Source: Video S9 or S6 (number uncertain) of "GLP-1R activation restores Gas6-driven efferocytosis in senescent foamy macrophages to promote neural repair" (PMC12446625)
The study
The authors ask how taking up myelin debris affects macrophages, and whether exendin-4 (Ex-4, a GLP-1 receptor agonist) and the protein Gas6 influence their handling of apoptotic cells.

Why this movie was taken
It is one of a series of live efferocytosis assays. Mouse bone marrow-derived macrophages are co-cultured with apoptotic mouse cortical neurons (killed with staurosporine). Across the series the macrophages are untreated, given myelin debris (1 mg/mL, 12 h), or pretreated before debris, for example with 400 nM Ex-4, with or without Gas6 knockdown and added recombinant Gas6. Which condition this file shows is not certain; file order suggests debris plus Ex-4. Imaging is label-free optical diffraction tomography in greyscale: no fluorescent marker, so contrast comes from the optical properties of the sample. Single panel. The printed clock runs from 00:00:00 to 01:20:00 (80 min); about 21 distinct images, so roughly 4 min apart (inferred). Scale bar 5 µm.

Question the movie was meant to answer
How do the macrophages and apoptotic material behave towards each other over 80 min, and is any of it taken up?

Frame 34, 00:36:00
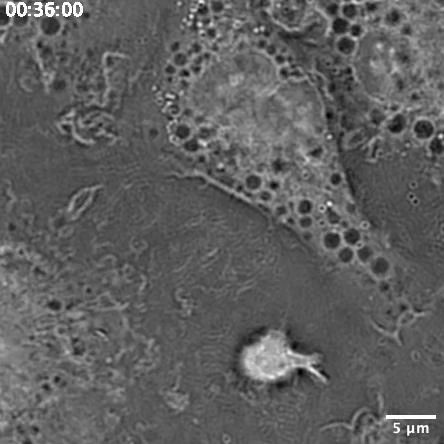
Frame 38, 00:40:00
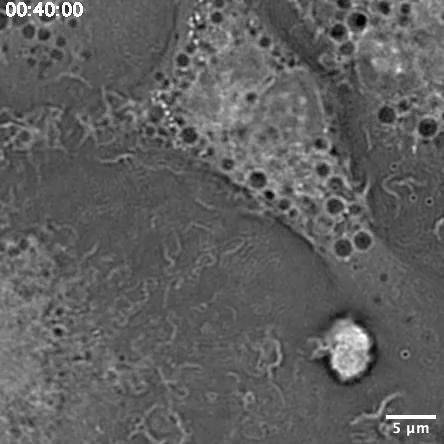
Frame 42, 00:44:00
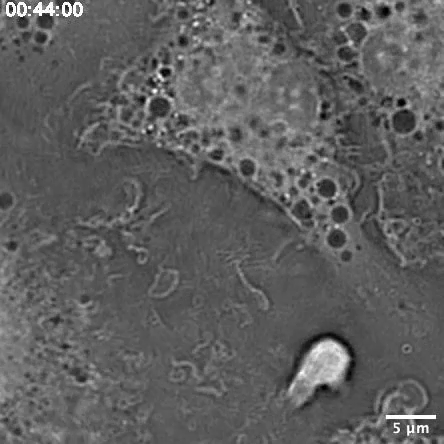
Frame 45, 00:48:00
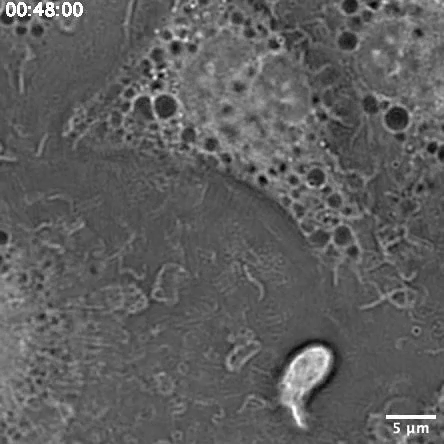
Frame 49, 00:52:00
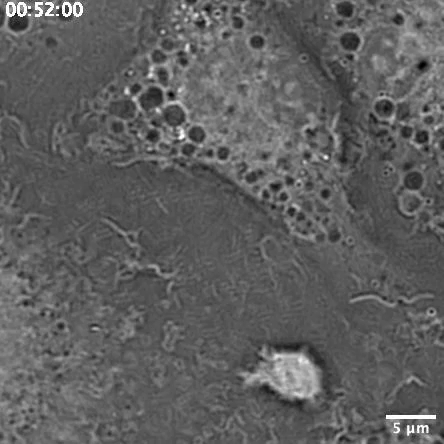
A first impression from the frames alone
The supposed apoptotic target moves like a polarised cell: it extends a process, advances along it, and drops or keeps a rear tail. Seen: at 36 min the body carries a forked process about 4 µm long. By 40 min it has moved about 8 µm along that line, the process has gone and a short frill trails. At 52 min a frayed process points toward the third macrophage, and at 56 and 60 min the body has advanced roughly along that direction. Process orientation preceding displacement at least twice is not explained by the background, which expects a passive corpse. Inference: this could be a small living cell or motile cell fragment in the culture, a corpse with residual contractility, or a corpse pulled by macrophage membrane that deforms it in the direction of pull. If the first, failed uptake would reflect a viable target and not a macrophage defect, which matters for scoring the assay.

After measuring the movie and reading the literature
Supposed dead neuron moves like a living cell
In the one movie a spinal-injury paper uses to show debris-fed macrophages failing to eat a dead neuron, the single outlined "dead" target travels at least 86 µm and changes shape at every step, so it may be a living cell that should not be eaten, though whether it is alive was not tested and pushing by neighbouring macrophages cannot be excluded.

Whether this body is alive could not be tested: the movie has no viability, nuclear or identity label. What is seen is one object in one movie.

The movie matches the MD row of Fig. 3L, so the condition is debris alone, not debris plus exendin-4. The text says such macrophages "failed to initiate engulfment", and the magenta outline marks the very body discussed here.

Across 21 images the body travels at least 86 µm, ends 17 µm from its start, and changes shape at every step. The first reader's episodes are there. A forked process at 36 min points within 20 degrees of an 8.1 µm jump; a frayed process at 52 min points within 15 degrees of the next step; and the run from 40 to 64 min is nearly straight. Process direction predicts the next step modestly: within 45 degrees in 10 of 19 steps, opposite in 4 of 19 (mean cosine 0.34, p=0.008; 0.23, p=0.046 without the prompting episodes). A fixed rear tail is not supported: the process trails at 20, 60 and 64 min but leads at 44-48 min.

The only measured free corpse, in mmc7, hardly moves or deforms before contact: outline overlap 0.93-0.98, against a median of 0.57 here. A dense body carried inside the mmc6 macrophage also keeps 0.93-0.98. By eye, the mmc8 target is quiet too. So quiet free targets are 2 of 2, one of them measured. Against this, the mmc7 corpse in its macrophage's grip drops to 0.67-0.93, partly from ruffles, which overlaps our body's better steps; and the large mmc5 control target does move and stretch. No similar small crawling body appears in five other movies.

I infer a living stray cell or motile fragment (about 50%). The main rival is a soft corpse pushed by thin macrophage membrane (about 30%): zebrafish epithelium pushes apoptotic targets that have no motility of their own, and ruffles fill the gap here. A dying neuron with residual contractility is less likely. Motile anuclear cell fragments are also known.

The practical point is narrow. This movie alone is weak evidence of a macrophage defect, because a viable target should not be eaten. It says nothing about other targets, the field counts (Fig. S4C) or the fluorescence data. The supplement states one frame per minute; those stacks, or new ones with annexin V and separate dyes, could decide. The movement shows in the paper's panels but is not discussed in passages read. Searches found no identical case.

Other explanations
1. Soft corpse pushed or dragged by macrophage membrane (about 30%). For: ruffle-like lines fill the gap, so thin lamellae may lie under the body; it touches or nearly touches the elongated macrophage at 0 and 8 min; pushing arms move apoptotic targets that have no motility of their own in zebrafish. Against: processes look as dense as the body and continuous with it; at 36-60 min visible granular cell bodies are several µm away; dense bodies in mmc6 and mmc7 stay more compact, though these may simply be stiffer.
2. Dying neuron with residual contractility or blebbing (about 15%). For: staurosporine for 4 h, then washed out, so early-stage cells are possible. Against: blebbing in place does not explain an 86 µm path or a 19 µm straight run; free corpses in mmc7 and mmc8 are quiet.
3. Drift, focus change, splicing or different objects (about 5%). Against: macrophages stay in place and one dense body of similar area is in every image. Focus change may alter the outline in some frames, and at 4 min intervals identity between frames is inferred from there being only one such body.

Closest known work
Nearest opened: PMC13522565 (passages). Zebrafish epithelial arms push apoptotic targets without motility in the targets. Same: targets displaced by living neighbours. Differs: embryo epithelium; here macrophages in a dish, no pushing arm identified, and the target bears processes.
PMC13419584 (passages; preprint): anuclear neutrophil cytoplasts crawl with changing shape at about 0.12 µm/s (about 7 µm/min). Same: motile body that may lack a nucleus. Differs: lung neutrophils, faster than the lower bound here; nuclear status here unknown.
PMC7612538, PMC7262594 (search abstracts only): Drosophila macrophages clearing corpses; self-moving corpses not mentioned in the excerpts.
PMC10751241 (search abstract only): efferocytosis assay with separately tagged eaters and targets, the control absent here.
Left as new: only this case, a process-bearing, travelling body outlined as the apoptotic target in a label-free assay. Motile small cells and pushed corpses are known kinds. Eight searches found no identical report.

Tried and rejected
Duplicate frames: accounted for, 21 images used.
Drift: too small. A template track of a small ring was unreliable (correlation 0.3-0.4 in many frames) and is not used.
Rotation only: overlap still 0.68-0.70.
Template tracking of targets in mmc5, 6 and 8 gave mostly low to moderate correlations and is not used; mmc8 is stationary by eye for 36 min.
Strict front-process/rear-tail polarity: rejected; 10 of 19 steps go with, 4 of 19 against the longest process.
Nucleus in the body: not resolvable.
Main-movie threshold 160 with strong opening failed; threshold 160 with light opening lost most of the body in at least one frame (area 3.3 µm2).
mmc7 masks at 72-80 min failed and are not used.

